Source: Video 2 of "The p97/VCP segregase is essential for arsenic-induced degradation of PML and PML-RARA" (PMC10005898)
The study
The authors work on PML, a protein that gathers in discrete nuclear structures called PML nuclear bodies, and on how cells handle PML when exposed to arsenic, a drug used against acute promyelocytic leukemia. They use human U2OS cells in which the PML gene was knocked out and replaced by YFP-tagged PML (isoform V).

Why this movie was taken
It is one of four matched time-lapse conditions (untreated, arsenic, the p97 ATPase inhibitor CB-5083, or both drugs). This one is 1 μM arsenic alone. Green is YFP-PML, so green spots are PML bodies; no other marker is shown and cell outlines are not visible. Single panel, widefield DeltaVision microscope at 37°C and 5% CO2; 5 z-planes 2 µm apart, deconvolved and shown as a maximum intensity projection. One frame every 15 min for 6.75 h; no clock is printed. Scale bar 5 µm.

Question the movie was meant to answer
During arsenic exposure, what happens, if anything, to the number, size, shape and brightness of the PML bodies over time?

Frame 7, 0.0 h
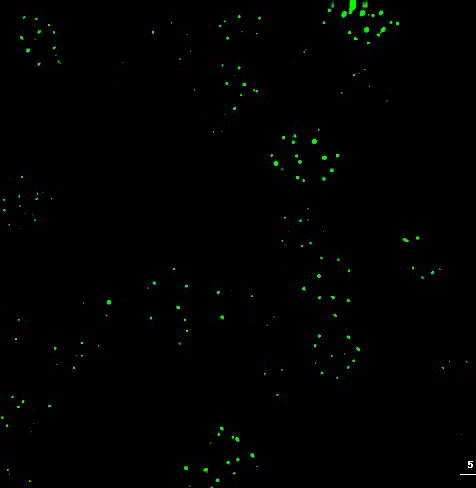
Each cluster of spots is probably one nucleus, where YFP-PML has condensed into separate nuclear bodies. PML molecules assemble through their RING/B-box/coiled-coil region, and the bodies are held together by SUMO conjugated to PML and by SUMO-binding motifs, which also recruit partners such as Sp100 and DAXX. PML normally exchanges between bodies and a dilute nucleoplasmic pool. Because isoform V is the only PML here, these bodies lack the usual isoform mix; in other work PML-V is the slowest to exchange, with a residence time near 16 minutes [PMC2854101].

Arsenic is known to bind PML cysteines and promote its multimerization and SUMOylation. The ubiquitin ligase RNF4, with TOPORS in more recent work [PMC12002637], then recognizes the SUMO and ubiquitylates PML, sending it to the proteasome. The movie tests how that sequence alters the bodies when p97, which can extract ubiquitylated proteins from assemblies, is left active.

At this point the bodies are compact and mostly round, with roughly 5 to 18 in the clearer nuclei. Nuclei differ widely, some holding large bright bodies and others a few faint ones, probably reflecting different YFP-PML levels and focal depth. Little nucleoplasmic PML is visible, though this display could hide a dilute pool. Six earlier time points drift out of focus, so by the 15-minute spacing these cells have probably already had about 1.5 h in arsenic. This frame is therefore a working reference, not an untreated baseline.

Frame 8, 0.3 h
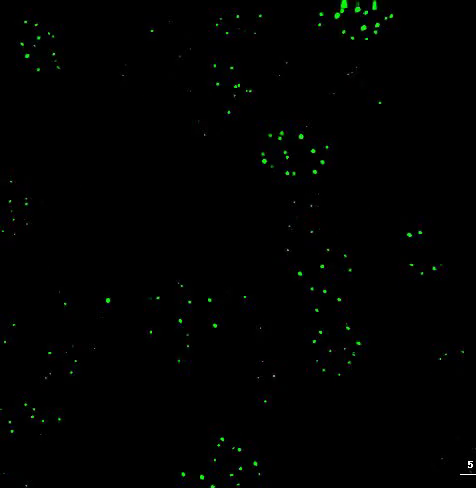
PML bodies have not visibly changed over this 15-minute step. In the large bright nucleus near the centre, all 16 or so bodies keep their relative positions, sizes and brightness while the whole set shifts together. The nucleus, or the cell carrying it, has therefore moved, and the bodies rode along, probably held in place by the surrounding chromatin. This stable pattern also lets individual bodies be followed, and I see no convincing fusion, splitting or loss among them.

The dim nucleus just below shows fewer and fainter bodies, and its pattern has changed. Small bodies are easily lost between planes 2 µm apart when a nucleus tilts or rotates, so this is not evidence of degradation.

In other cells carrying only PML-V, arsenic raised PML SUMOylation within an hour, whereas extensive loss was seen at 24 h [PMC3889398]. The chemistry may therefore be well under way here without visibly altering the bodies from one frame to the next.

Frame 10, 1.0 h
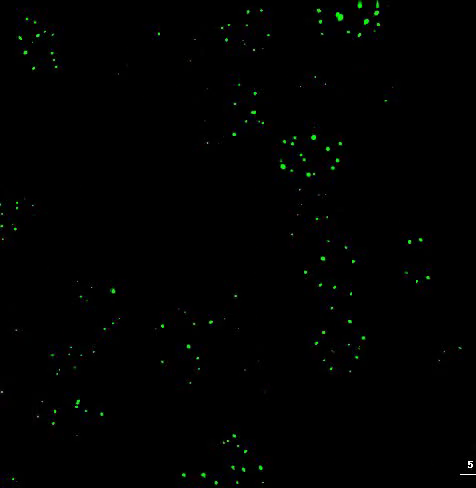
PML bodies persist through this first followed hour, but neighbouring bodies may be starting to coalesce. In the bright central nucleus all 15 or so can still be matched one to one as the nucleus drifts. Within two close pairs, however, one member has become larger or brighter while its partner has faded. PML could be passing between them, though a small focal shift could look the same.

In the nucleus above and beside it, two closely spaced bodies now overlap as one elongated body, and in the very bright nucleus at the field edge two neighbours have met to form one large, two-lobed body. The second is a possible fusion but needs to persist and round up, since overlap in projection can mimic contact. Arsenic-driven PML multimerization and SUMOylation could make bodies stick together; untreated bodies also fuse occasionally, so contact alone does not report the drug.

YFP summed over five followable nuclei is only about 5% lower than at the start, which is too little to call PML degradation. The dim nucleus regained visible bodies, supporting focus or rotation over loss.

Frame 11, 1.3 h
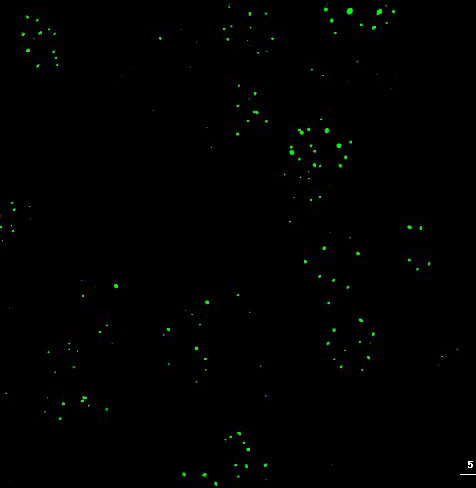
PML bodies remain numerous and compact at 1.3 h, with local contact between bodies but no loss in number. In the edge nucleus, the large two-lobed body from the possible fusion now looks single and rounder. That fits two bodies merging and relaxing into one, although a change in viewing angle could also smooth its outline. The elongated body in the nucleus above and beside the central one persists but still looks two-lobed, so its two members may be touching without having fused.

The bright central nucleus keeps about 15 bodies while moving, and two that were clearly separate now touch in projection. My suggestion that PML was passing between paired bodies is weakened: one faded partner has brightened again and one enlarged member has shrunk, as focal shifts would produce.

YFP-PML is beginning to differ between nuclei. The nucleus below the central one and the small nucleus beside it are roughly 15 to 20% dimmer than at the start, while the upper-left and lower-right nuclei are unchanged. Arsenic-driven SUMOylation and ubiquitylation may be under way, but a drop this small and uneven could still be focus.

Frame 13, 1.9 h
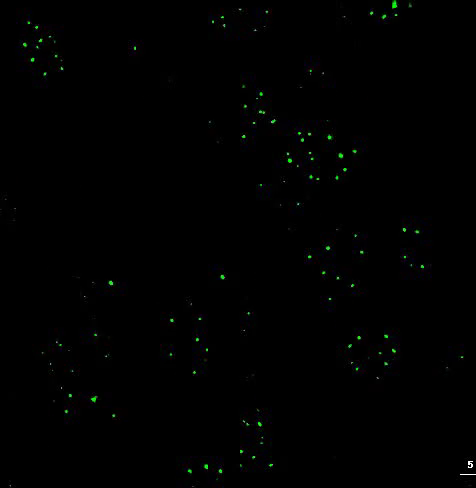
PML bodies are still nearly all present, but several nuclei now hold less YFP-PML. The central nucleus keeps about 16 bodies, yet many of them, including the largest, have become smaller or dimmer, and their summed YFP has dropped to about three quarters of its starting value, mostly within one 15-minute step. The nucleus below it and the small nucleus beside that one have fallen to a similar level, while the upper-left and lower-right nuclei have hardly changed. PML leaving the bodies through arsenic-driven ubiquitylation would do this, although so abrupt a step in the central nucleus could include a change of focus.

Local clustering is clearest in the lower-left nucleus, where three closely spaced bodies draw together into one irregular, three-cornered outline. They touch or overlap without relaxing into a sphere; arsenic-driven multimerization and SUMO–SIM binding could make PML stick this way.

Contact does not always lead to fusion. The touching pair in the bright central nucleus has separated, and the elongated body in the nucleus above and beside it resolves into two. The edge nucleus is leaving the field, so its large body can no longer be judged.

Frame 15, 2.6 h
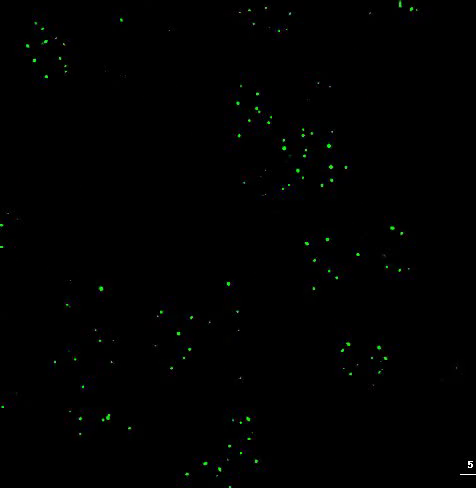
PML bodies keep their number at 2.6 h, while their YFP-PML stays reduced. In five followable nuclei about 52 of 54 bodies remain, but their summed brightness is about 79% of the start. The drop in the central nucleus has not recovered, which makes a passing focus change less likely and gradual PML loss more likely.

Close contact between bodies is proving largely reversible. In the lower-left nucleus the three-cornered cluster first stretches, then leaves a small body beside a still uneven larger one, so at most two have merged. In the nucleus above the central one, another elongated body also resolves into two. Arsenic-modified PML may be sticky without fusing readily, but bodies passing over one another in projection would look the same.

The central nucleus keeps its 15 or so bodies while their pattern turns as a set, suggesting that the nucleus rotated with its bodies held in the surrounding chromatin.

In the nucleus below and beside it, one small body dims and then disappears while its neighbours remain. This could be a body falling below detection as PML is degraded, but a single body drifting out of focus explains it equally well.

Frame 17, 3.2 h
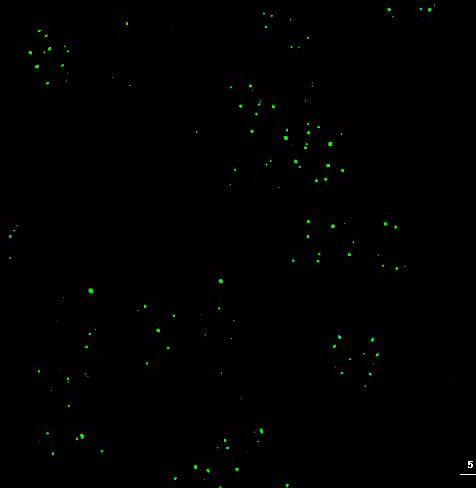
PML bodies are dimming more than they are disappearing at 3.2 h. Five followable nuclei still hold about 52 of their original 54 bodies but only about 77% of the summed YFP, so PML is probably being drawn out of bodies that remain standing. The central nucleus retains about 15 bodies, arguing against wholesale clearance of its bodies.

Some nuclei also resolve fewer separate bodies where neighbours lie close together. In the lower-left nucleus, the two lobes of the uneven body have become one compact, slightly oval body, with the small third body still beside it. This is a possible fusion, and if real its rounding would mean PML can still rearrange within the body. In the nucleus above the central one, a close pair has appeared as a single body since 2.9 h, while another pair looks elongated; similar contacts there have come apart before.

In the nucleus above and to the right of the lower-left one, about eight bodies become five clear ones and a faint one within 15 minutes. Merging could account for one close pair. Another missing body had only just brightened, so focus or rotation is likelier than abrupt degradation.

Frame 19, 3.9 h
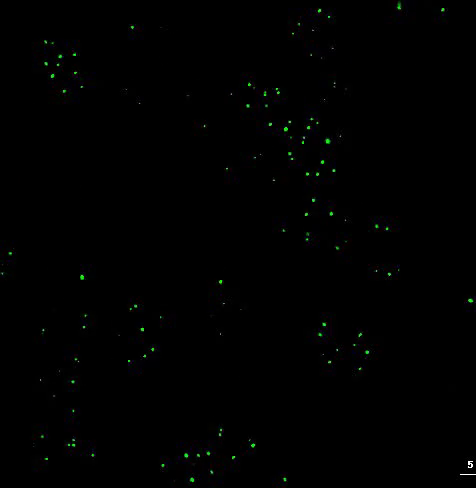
PML bodies are coming apart from close contacts rather than coarsening, while their YFP-PML keeps slipping. Across five followable nuclei summed YFP is about 72% of the start and 48 of 54 bodies remain, so number is now starting to follow brightness. The small nucleus beside the one below the centre has lost the most: it still shows five bodies, but with about half the YFP.

In the lower-left nucleus the compact body resolves into two beside its small neighbour, making three separate bodies again, so they had most likely only touched or overlapped. In the nucleus above the central one, a body that looked single also resolves into two. Reversible association or movement in depth would explain both better than liquid-like fusion.

The nucleus above and to the right of the lower-left one regains about eight bodies, supporting focus or rotation for its earlier drop. The central nucleus keeps about 15 or 16, and the one below it keeps about eight while migrating, several of them dim.

In the nucleus between the lower-left and lower-right groups, the second-brightest body fades while the brightest persists. That could be PML loss, but one dimming body cannot separate degradation from defocus.

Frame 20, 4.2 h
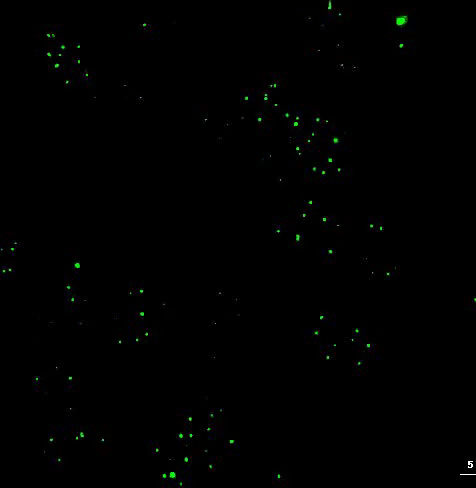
Arsenic still has not cleared PML bodies at 4.2 h, but both number and brightness are now down: five followable nuclei show about 44 of their original 54 bodies and about 69% of the YFP. One nucleus has lost its main body. In the nucleus between the lower-left and lower-right groups, the bright body that outlasted its neighbour at 3.9 h is no longer visible within 15 minutes, while the small, faint bodies around it roughly keep their arrangement. After the earlier fading this could be local PML loss, but such a sudden disappearance fits movement out of the imaged depth better, unless it stays missing.

Elsewhere, reversible contact continues. In the lower-left nucleus, two of the three separated bodies touch again. In the nucleus below the central one, a close pair becomes a single elongated body and a faint body drops out, leaving about six or seven visible.

The central nucleus keeps about 14 bodies, and the upper-left nucleus about 10 of 12 with little dimming, while the small nucleus beside the one below the centre has fallen to about half its YFP. PML turnover is therefore not synchronous across cells. A very large, irregular body near the upper edge came into view as cells moved, so it cannot be counted as growth.

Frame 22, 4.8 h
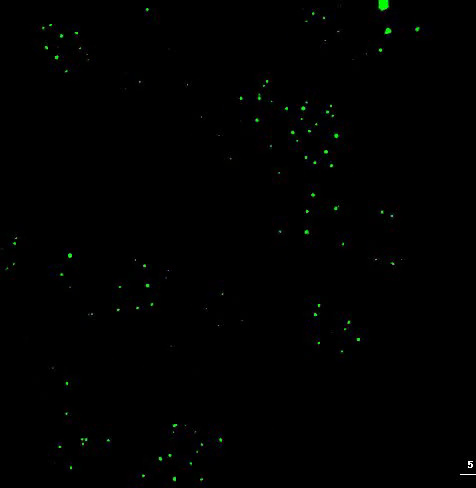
PML bodies still persist in most nuclei at 4.8 h, but nuclei are losing them gradually: five followable nuclei are down to about 42 of 54 bodies and 65% of their starting YFP. In the upper-left nucleus, which had held its YFP until now, two small bodies dim progressively along one side and another disappears. In the nucleus at lower right, one small body fades and then vanishes. Stepwise fading is how arsenic-driven PML degradation might look, though one-sided dimming could equally be a tilting nucleus. The main body lost from the nucleus between the lower-left and lower-right groups has not come back, which strengthens real loss over a brief focus change.

Elsewhere, bodies recover. The nucleus above and to the right of the lower-left one dims at 4.5 h, then shows about seven bright bodies again. The central nucleus resolves about 15 as its upper-right pair becomes three. Fission could do this, but a body moving into focus is as likely.

The lower-left contact separates again into three bodies. In the nucleus below the central one, the elongated body has stayed rounder for two frames, making fusion possible but not secure. The largest bodies at the bottom edge left the field as their nucleus migrated, so they were not degraded in view.

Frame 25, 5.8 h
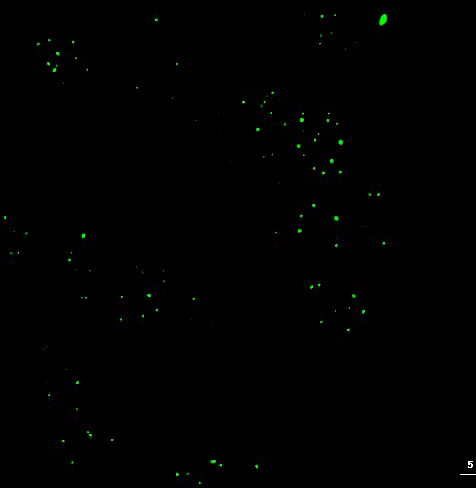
Arsenic-treated nuclei still keep many of their PML bodies at 5.8 h, though five followable nuclei now hold only about 63% of their starting YFP and 41 of 54 bodies. In the nucleus below the central one PML may be concentrating into fewer, larger bodies. One body there takes in or covers its tiny neighbour by 5.1 h, then looks larger and brighter through 5.8 h. Because it has stayed single, fusion is more credible here than in the earlier contacts, though focus could add to the brightness.

In the nucleus at the upper edge, the huge body looks smooth and oval at 5.5 and 5.8 h, and its smaller companions disappear between 5.1 and 5.5 h. Its lumpy look before that came while it lay against the field edge, where the image is smeared, so no rounding can be claimed. Companions vanishing in one step fit movement out of depth better than degradation or merging.

Several very faint bodies left of the central nucleus fade, as slow PML loss might look, but one nearby brightens. The central nucleus keeps about 15 bodies with roughly 60% of its starting YFP, and a touching pair at lower right separates again. The bottom nucleus is leaving the field, so its falling count does not report PML loss.

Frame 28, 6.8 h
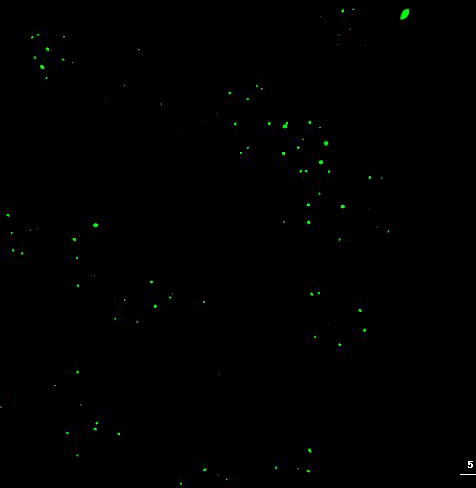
PML bodies still survive in nearly every nucleus at 6.8 h, but PML loss is now substantial. Five followable nuclei hold about 34 of their original 54 bodies and little more than half of their starting YFP. The extent differs: the upper-left nucleus keeps about two thirds, the central one about half, and the small nucleus beside the one below the centre only about a quarter. The central nucleus drops from about 15 bodies to roughly 12: its upper-right pair shortens into one body, a small body touches a larger neighbour, and one faint body disappears. At lower right, the six brighter bodies remain while at least one faint companion is lost.

Contact still does not guarantee fusion: another central pair draws together by 6.4 h, then separates. Toward the left edge, two small adjacent bodies become one brighter body that stays single for two frames, a credible but short-lived fusion candidate. The body I favoured as fused below the central nucleus has not kept growing. The huge upper-edge body is ragged at 6.4 h and oval again at 6.8 h, so its shape is not settling.

Degradation after arsenic-driven SUMOylation and ubiquitylation probably explains the decline, with bodies disappearing once too little PML remains to detect. Some merging adds to the lower count but cannot lower total YFP. Focus may distort single nuclei, but it would not dim them all steadily. So 1 μM arsenic has removed much PML-V without clearing the bodies.

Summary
YFP-PML-V assembles into nuclear bodies held together by PML multimerization and SUMO–SIM binding. In other work, arsenic binds PML and promotes its SUMOylation; RNF4 and TOPORS then help ubiquitylate it, and p97 extracts it for the proteasome [PMC12002637]. None of these steps is labelled here.

The followed stretch begins after six time points that drift out of focus, so 0.0 h is probably about 1.5 h into arsenic, and at 15-minute spacing it covers about 5.25 h. Through 1.3 h, bodies stayed compact and numerous, moving as sets with their nuclei. They then dimmed before they disappeared. In five followable nuclei, summed YFP fell to 82% at 1.9 h, 77% at 3.2 h, 65% at 4.8 h and 54% at 6.8 h, while visible bodies went from 54 to 51, 52, 42 and 34. From 1.0 to 4.8 h neighbours repeatedly touched and separated; the lower-left nucleus's apparent fusion at 3.2 h resolved again by 3.9 h. Gradual PML loss with limited merging probably explains this.

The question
Number and brightness both fall by 6.8 h, brightness first. In the five nuclei about 37% of bodies and 46% of YFP are lost. Loss is uneven: the upper-left nucleus keeps about two thirds of its YFP, a small nucleus near the centre only a quarter. Size does not grow overall, and several larger bodies shrink. Shape stays compact and roughly round, apart from transient elongated or lobed contacts.

The matched movies help assign this. Over the same time points the untreated movie shows total YFP rising by about 20% and bodies enlarging, so bleaching under this imaging does not explain the loss. With arsenic plus the p97 inhibitor, YFP does not fall, and bodies become fewer and much larger. The loss therefore follows arsenic and appears to need p97. Another arsenic movie, with control siRNA, declines similarly and still has some bodies at 9.75 h. In separate work on YFP-PML-V cells, arsenic likewise lowered body number and YFP without a significant change in size over 15 h [PMC12002637]. Each condition is one field here; rotation, coarse z-sampling and a saturating display limit exact values.

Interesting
1. Bodies lose PML before they vanish: by 3.2 h about a quarter of the YFP is gone but nearly all bodies remain. Extraction may erode each body until it drops below detection. Confidence is moderate, because the display hides very dim bodies and a focus change could add to the 1.9 h step. Integrated 3D intensity tracking of single bodies, with and without p97 inhibitor, would test this.

2. Bodies touch repeatedly but rarely stay fused. PML-V's slow exchange [PMC2854101] and confinement by chromatin could both hold them apart. With p97 blocked, bodies become fewer and larger, so arsenic-modified PML may well be able to coarsen if it is not removed; new synthesis could also enlarge them. Confidence is moderate, since projection can mimic contact. Fast, finely sampled 3D imaging and half-body FRAP would help.

3. One nucleus near the upper edge carries a body far larger than the others (4.2–6.8 h). It could reflect high PML expression or a cell-cycle state, since PML bodies aggregate into fewer, larger structures in mitosis [PMC6721746]. Confidence in the size difference is high, in its cause low. Cell-cycle reporters, total PML measurement and correlative electron microscopy would help.

